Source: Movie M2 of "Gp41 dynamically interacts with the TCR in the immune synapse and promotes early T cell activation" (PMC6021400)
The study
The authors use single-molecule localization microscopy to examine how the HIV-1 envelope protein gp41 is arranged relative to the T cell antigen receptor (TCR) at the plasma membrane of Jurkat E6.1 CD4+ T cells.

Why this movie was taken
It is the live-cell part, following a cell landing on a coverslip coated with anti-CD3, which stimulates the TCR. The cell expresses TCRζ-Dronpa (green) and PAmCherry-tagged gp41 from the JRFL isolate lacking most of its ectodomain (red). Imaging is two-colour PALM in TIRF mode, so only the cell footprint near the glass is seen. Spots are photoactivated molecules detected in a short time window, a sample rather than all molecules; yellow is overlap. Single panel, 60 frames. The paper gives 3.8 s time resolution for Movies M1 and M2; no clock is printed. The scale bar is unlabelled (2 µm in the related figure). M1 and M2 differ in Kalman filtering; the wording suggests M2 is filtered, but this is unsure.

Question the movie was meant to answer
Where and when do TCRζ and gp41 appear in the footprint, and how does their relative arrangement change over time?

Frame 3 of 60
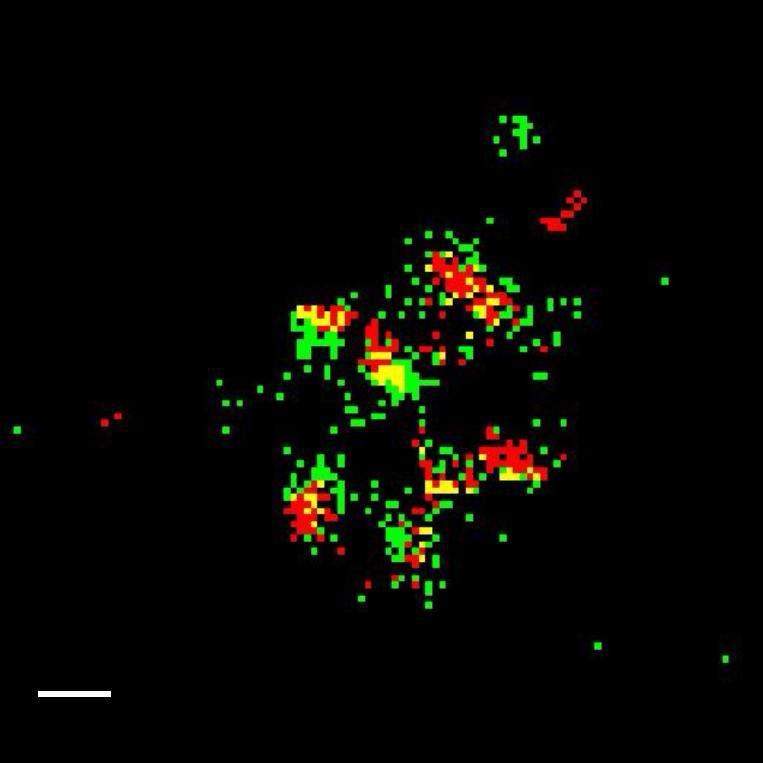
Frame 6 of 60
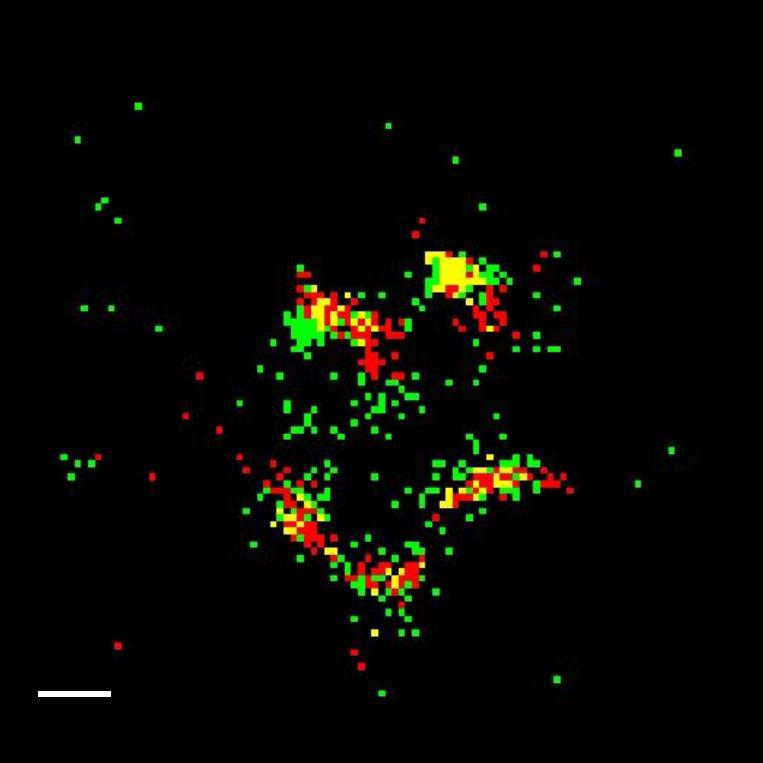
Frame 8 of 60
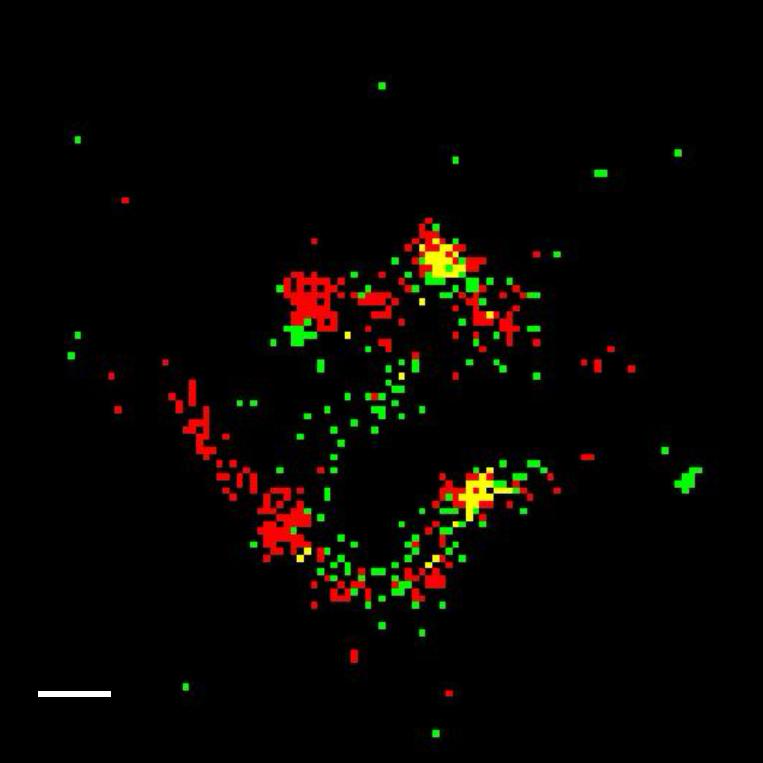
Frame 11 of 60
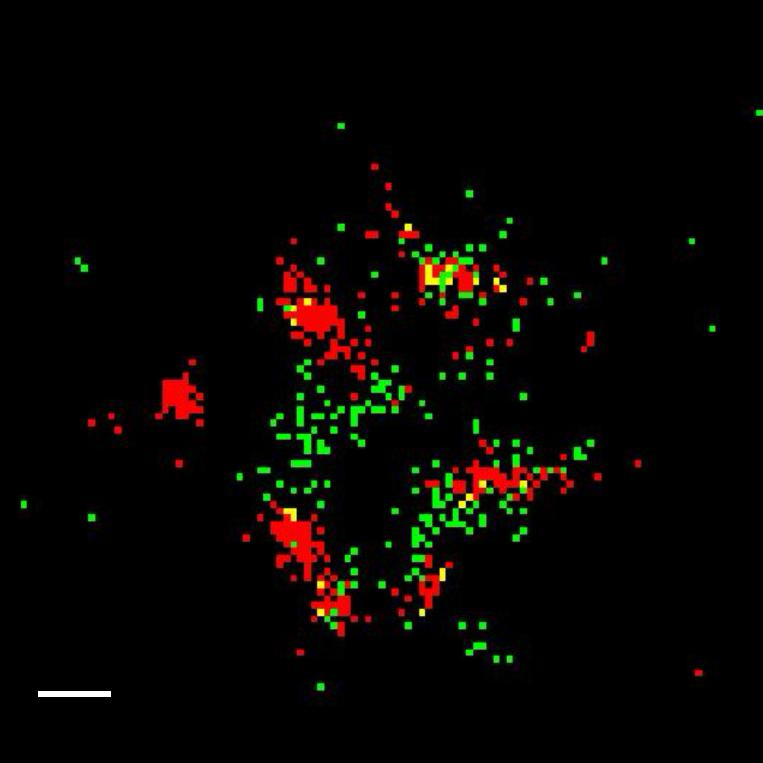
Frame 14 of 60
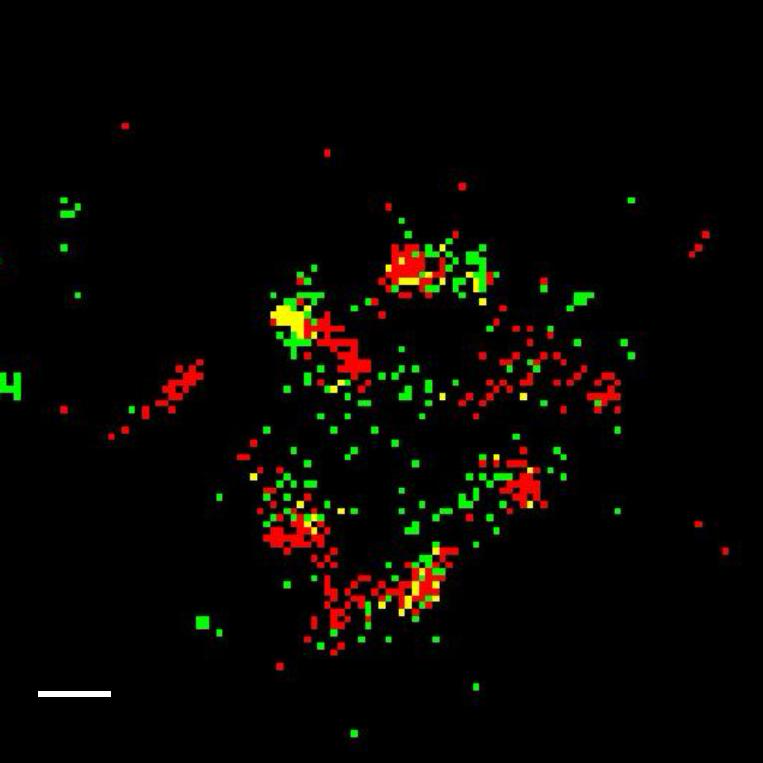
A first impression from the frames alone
Lower contact sites move away from near-stationary upper sites, so stage drift cannot explain all the motion. Seen in frames: by eye, the lower cluster shifts steadily outward by roughly 3 µm between frames 2 and 47 (2 µm bar assumed). The right-hand cluster moves the same way by about 2-2.5 µm by frame 43. The upper-left cluster moves by less than about 1 µm over the same time. The upper-to-lower gap widens from about 6 to about 10 µm by frame 36, while the patches keep their order around the ring. Established: stage drift moves everything equally, and TCR microclusters usually stay put or move inward. Inference: part of the contact is extending on one side, carrying mixed TCRζ/gp41 sites outward or replacing them with new sites further out. This qualifies the summary, which treated the shift as common to the whole pattern. Outward travel of TCRζ sites on fixed anti-CD3 would be unexpected; serial replacement would be less so.

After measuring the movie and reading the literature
Two lower TCR–gp41 patches move away late
In the one T cell filmed, two patches holding both the antigen receptor and the HIV protein gp41 move about 15-18% further from the two upper patches in a late burst, which picture drift cannot cause, but a third lower patch does not, and whether molecules are carried or replaced was not tested.

A Jurkat cell lands on anti-CD3 glass and forms a ring of patches holding TCRζ and gp41. The first reader saw lower and right-hand patches leave the upper ones and argued that stage drift cannot explain it all. In this single cell that holds for two patches and a limited time.

Three tests the stronger claim needs could not be run: registration on fixed beads, single-molecule tracks, and a membrane or actin label. There is also no second cell; M1 is the same recording before filtering. Cause and mechanism are therefore untested.

What is seen: from frame 26 to 38, all four distances from the lower and right patches to the two upper patches grew by 15-18%. They share four patches, so they are not independent. The result barely depends on the frames chosen, is present in red alone and, less strongly, in green alone, and in M1. A rigid-drift simulation stayed flat, and correlating the two halves of the ring without centroids agreed.

What speaks against the wider description: the lower-left patch came slightly closer to the upper-left one; two of ten distances among five sites shrank and one was unresolved. Between frames 14 and 26 everything shifted together without divergence. The outer end of the gp41 streak, offered as a fixed point, moves too. Before frame 8 the lower patch cannot be followed. The widening is smaller than the 6 to 10 µm quoted, and the figure and movie scale bars disagree 3.6-fold; Table S1 footprint areas favour the movie bar. Percentages are safe.

Uneven spreading of the footprint is the best account (inferred); tilting that brings other patches into TIRF range is a live alternative. The right-hand patch travels as a compact ridge and its old place empties. Carriage and rebuilding would look alike. A pair-lag test that detects 10% added re-detections found none at 30 s, but bleaching gives the same result.

The source paper states spreading, TCR-gp41 separation and new peripheral TCR sites; it does not report or plot patches moving apart, though Fig. 2D shows the same event. The nearest paper, using the same approach, reports early contacts that spread and fuse; outward TCR motion is known in primary T cells and reported missing in Jurkat cells on bilayers. What remains new is one measured case in one cell: a modest caution against treating these contacts as fixed.

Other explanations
1. Stage drift alone: excluded for frames 26-38 because separations change; sufficient for most of the frame 14-26 shift. 0.03. 
2. Kalman or display artefact: only green was filtered; red and unfiltered M1 agree. 0.02. 
3. Serial replacement, new detections further out without carriage: fits the paper's statement that new TCRs appear in newly forming areas. It must also empty the rear, as seen at RIGHT. Pair-lag test with a positive control run now: adding 10% same-place re-detections raises the gp41 ratio from 1.24 to 1.53 at lag 4 and from 1.00 to 1.21 at lag 8; the data show 1.00 at lag 8, so no sign of a re-detected immobile gp41 fraction of about 10% or more over 30 s. Bleaching would also give this, and the lag-4 baseline contains cluster shape, so it does not separate carriage from replacement. About 0.5 within the spreading account. 
4. Change of TIRF contact (tilting or rolling cell, other patches coming into range): could explain unequal site behaviour, including LL and TOP; untested without a membrane label. 0.2. 
5. Outward actin-wave transport of TCR: no actin label; reported missing in Jurkat cells on bilayers. 0.05.

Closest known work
PMC5821895 (opened), nearest: live two-colour SMLM of Jurkat TCRζ-Dronpa on anti-CD3, also Kalman filtered. Same: discrete early contacts, footprint growth. It reports new remote regions that spread and fuse. Left as new: a measured late divergence of two existing patches from two others, in one cell. I read passages, not its movies. 
PMC12936205 (opened by passages): about 40% of motile TCR microclusters move outward in primary T cells on fluid bilayers, led by actin waves, and this is missing in Jurkat cells. Same: outward TCR motion. Differs: mobile ligand, mature synapse, single microclusters; here whole patches, early contact, fixed antibody, laboratory-frame direction unknown. 
PMC6021400: source, opened. 
PMC7399036, PMC4923147: seen only as search abstracts, not opened.

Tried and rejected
Unseeded tracking jumped between neighbours before frame 8, after 41, and for LL after 29; some single-channel series in a check jump (M2G frame 10, RIGHT-LOW 0.03 um) and were not used. Sites are therefore hand-seeded; the frame-choice scan checks the dependence on frames, not on seeds, and the block correlation is free of seeds but uses chosen boxes. Affine fits show no clean dilation. Off-cell spots last only 3-5 frames and cannot serve as fiducials. OUT as fixed reference: rejected, it moves. M1 as replicate: rejected, same cell. Calling the four distances independent (earlier draft): withdrawn. Pair-lag test: now has a positive control but still cannot separate carriage from bleaching plus replacement.

